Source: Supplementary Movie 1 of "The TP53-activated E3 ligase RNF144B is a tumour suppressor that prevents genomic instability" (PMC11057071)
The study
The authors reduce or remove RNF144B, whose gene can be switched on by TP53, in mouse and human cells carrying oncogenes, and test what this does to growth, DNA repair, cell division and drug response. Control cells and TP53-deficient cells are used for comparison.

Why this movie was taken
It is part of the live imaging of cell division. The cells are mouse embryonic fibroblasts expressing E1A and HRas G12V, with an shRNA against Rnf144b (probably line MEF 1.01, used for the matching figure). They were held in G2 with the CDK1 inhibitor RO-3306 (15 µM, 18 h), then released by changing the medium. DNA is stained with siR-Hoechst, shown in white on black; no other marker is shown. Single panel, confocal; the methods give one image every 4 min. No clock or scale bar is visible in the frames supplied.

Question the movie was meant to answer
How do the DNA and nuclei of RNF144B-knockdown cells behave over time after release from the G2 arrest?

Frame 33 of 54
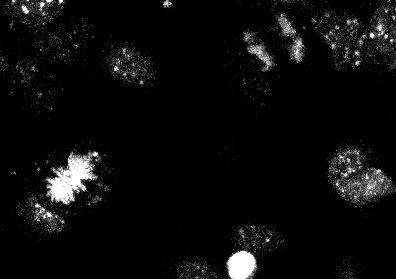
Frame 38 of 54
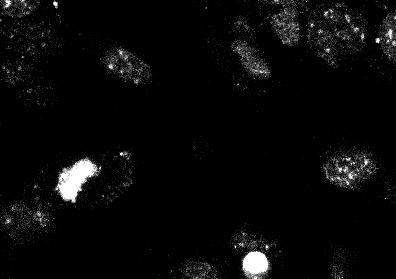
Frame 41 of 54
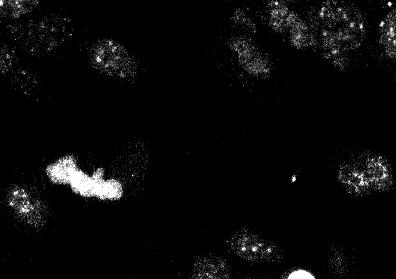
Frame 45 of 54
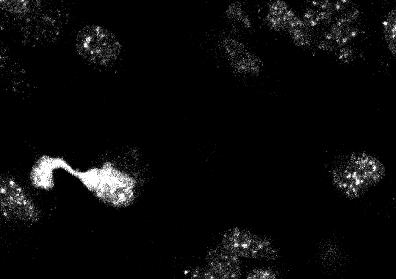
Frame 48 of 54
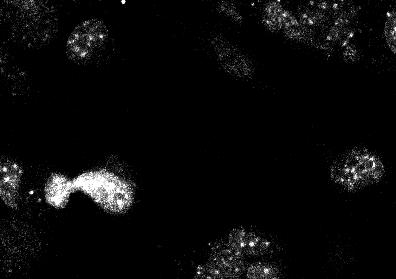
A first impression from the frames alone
The failed division stretches chromatin roughly across the old plate, so the apparent plate rotation may be a heavily bridged anaphase. Seen: the plate at frames 37-38 runs along one diagonal. By frames 40-41 the mass is elongated at about 70 degrees to it and reaches into the dark, speck-free zone on the plate's concave side. That axis then necks and becomes the DNA bridge. Inference: the elongated mass may not be a rotated plate. It could be two incompletely separated sister sets pulled along the original spindle axis with massive bridging. This would date anaphase to about frames 38-40 and argue against slippage. Plate rotation followed by furrowing remains possible because frame 39 is not in the supplied sheets.

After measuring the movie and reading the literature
Undivided chromosome plate appears to turn, then stretches
In one RNF144B-depleted cell leaving mitosis at the usual time, no two clean chromosome sets were seen: in the flat image the whole bar seems to turn by about 65 degrees in two frames, is pulled out along its own length into a thick DNA bridge, and then collapses into one lobed nucleus.

The decisive tests cannot be run here: the movie has no spindle-pole, kinetochore or cyclin marker and no depth series. What follows is one cell of three dividing in this movie, and of eight seen in five movies.

The reader's observation holds. The chromosome bar lies at 49-66 degrees in frames 37-38 and at 159-165 in frames 40-41, lengthens to 127 px, necks to 4.5 px at frame 46 and collapses into one lobed nucleus by frames 48-49. The angles hold at all thresholds tried.

The reader asked for frame 39. It shows one unbroken, narrow bar at 19 degrees with its right end in the formerly clear zone. Sister sets pulled straight apart should pass through a rounder shape: synthetic splits reach an aspect of 1.29-1.52 near that angle, against 2.15 here. Both real anaphases with usable masks also rounded, Movie 3 from 1.61 to 1.04 and Movie 5 from 1.66 to 1.30. Frame 38 turned 65 degrees overlaps frame 40 better than separated copies do, 0.72 against 0.51. In projection, the bar mostly turns first and stretches afterwards.

Several results speak against a firm verdict. The overlap fit misjudged two of four ordinary anaphases. Length and area had already grown by 25% and 21% at frame 40. A clipped tracker gave frame 39 a lower aspect of 1.62. Only three splitting directions were simulated. Movie 5's upper cell, an unresolved multipolar anaphase, runs through similar angles, 33, 20 and 156 degrees. Bridged or multipolar anaphase therefore stays a serious rival, and tilt out of focus is not excluded.

The timing part of the inference survives. The two neighbours separate 13 and 14 frames after nuclear breakdown, and this cell changes shape after 12-14. The cell body is elongated by frame 39. This is mitotic exit on schedule, not slippage after a long arrest.

The reading I favour, at about 40%, is inference: the sisters largely failed to part, portions of the bar went to opposite poles, and the bar swung toward the spindle axis before being stretched along it. A spindle that merely turned before an ordinary furrow does not explain stretching along the bar's own length.

The source paper's legend already reports the bridge, incomplete mitosis and re-merging; Fig. 5 and Fig. S6 do not show the turn. On-time exit with unseparated sisters is known after TOPO II loss (PMC2525683), and collapse after failed anaphase following RO-3306 release is known for SRBD1 loss (PMC11830093). Only the apparent turn is left as new, in a single cell, and nothing here ties it to RNF144B.

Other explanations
A. The reader's version, sister sets pulled straight apart with massive bridging, including a tri- or multipolar form: about 30%. For: normal timing; axis near the plate normal; Movie 4 frame 13 and Movie 5 frames 22-25 show bridged masses extending across the old plate; side prongs at 42-43 and a roughly one third/two thirds split would suit several poles. Against: rounding was measured in 2 of 2 such anaphases with usable masks (Movie 3, 1.61 to 1.04; Movie 5, 1.66 to 1.30) and is not seen here; frame 39 meets the reader's stated refuter, in projection only.
B. Whole spindle or cell turned, then the furrow cut a plate lying along the cell: about 15%. For: cell and bar both lie near 17-19 degrees at frame 39. Against: the cell axis turns about 14 degrees from 39 to 40 while the bar turns 34; a plate carried round with its spindle should then split across, not along, its length.
C. Out-of-plane tumbling or focus change: about 12%. For: optical section, local movement of the cell and neighbour. Against: width stays 27-28 px; area changes 8% from 38 to 39.
D. Slippage after long arrest, or display/splice artefact: about 3% together. Timing equals the neighbours; angles hold over thresholds.

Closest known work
Nearest opened: PMC11830093 (passages). SRBD1 loss, RO-3306 release, live H2B imaging: chromatids briefly pulled toward poles, massive entanglement, masses collapse and decondense into abnormal nuclei. Same: failed anaphase then collapse after G2 release. Differs: gene, cell type, no plate turning in the passages read.
PMC2525683 (opened, passages): TOPO II loss in fly S2 cells; timely mitotic exit, nondisjoined sisters moving to the same pole, bridges. Same: on-time exit without disjunction, the mechanism inferred here. Differs: kinetochores labelled there; no turning in the passages read.
PMC1762334 (opened, passages): PIASg-depleted HeLa; some metaphase plates rotate to a polar view; catenations block separation. Differs: prolonged metaphase block.
PMC4686863 and PMC2376110 (abstracts only): nondisjunction with aborted cytokinesis; multipolarity correlated with bridges.
Left as new: only the apparent turn of the undivided bar before it is stretched, in 1 cell. No hit described it, but searches cover titles and abstracts.

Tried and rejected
Rigid rotation versus two-copy separation as a stand-alone test: 2 of 4 control anaphases scored correctly, so supporting only. The first control run had poor segmentations and crashed. Fixed-window tracker for frame 39 (44x27, 29 degrees, aspect 1.62) set aside because the window is shorter than needed. Cell outline at frame 38 was mis-segmented and dropped. Movie 4 frame 13 moments rejected because the mask fragmented (aspect 1.08-1.41); only its appearance is used. Integrated DNA across anaphase not used because of saturation.

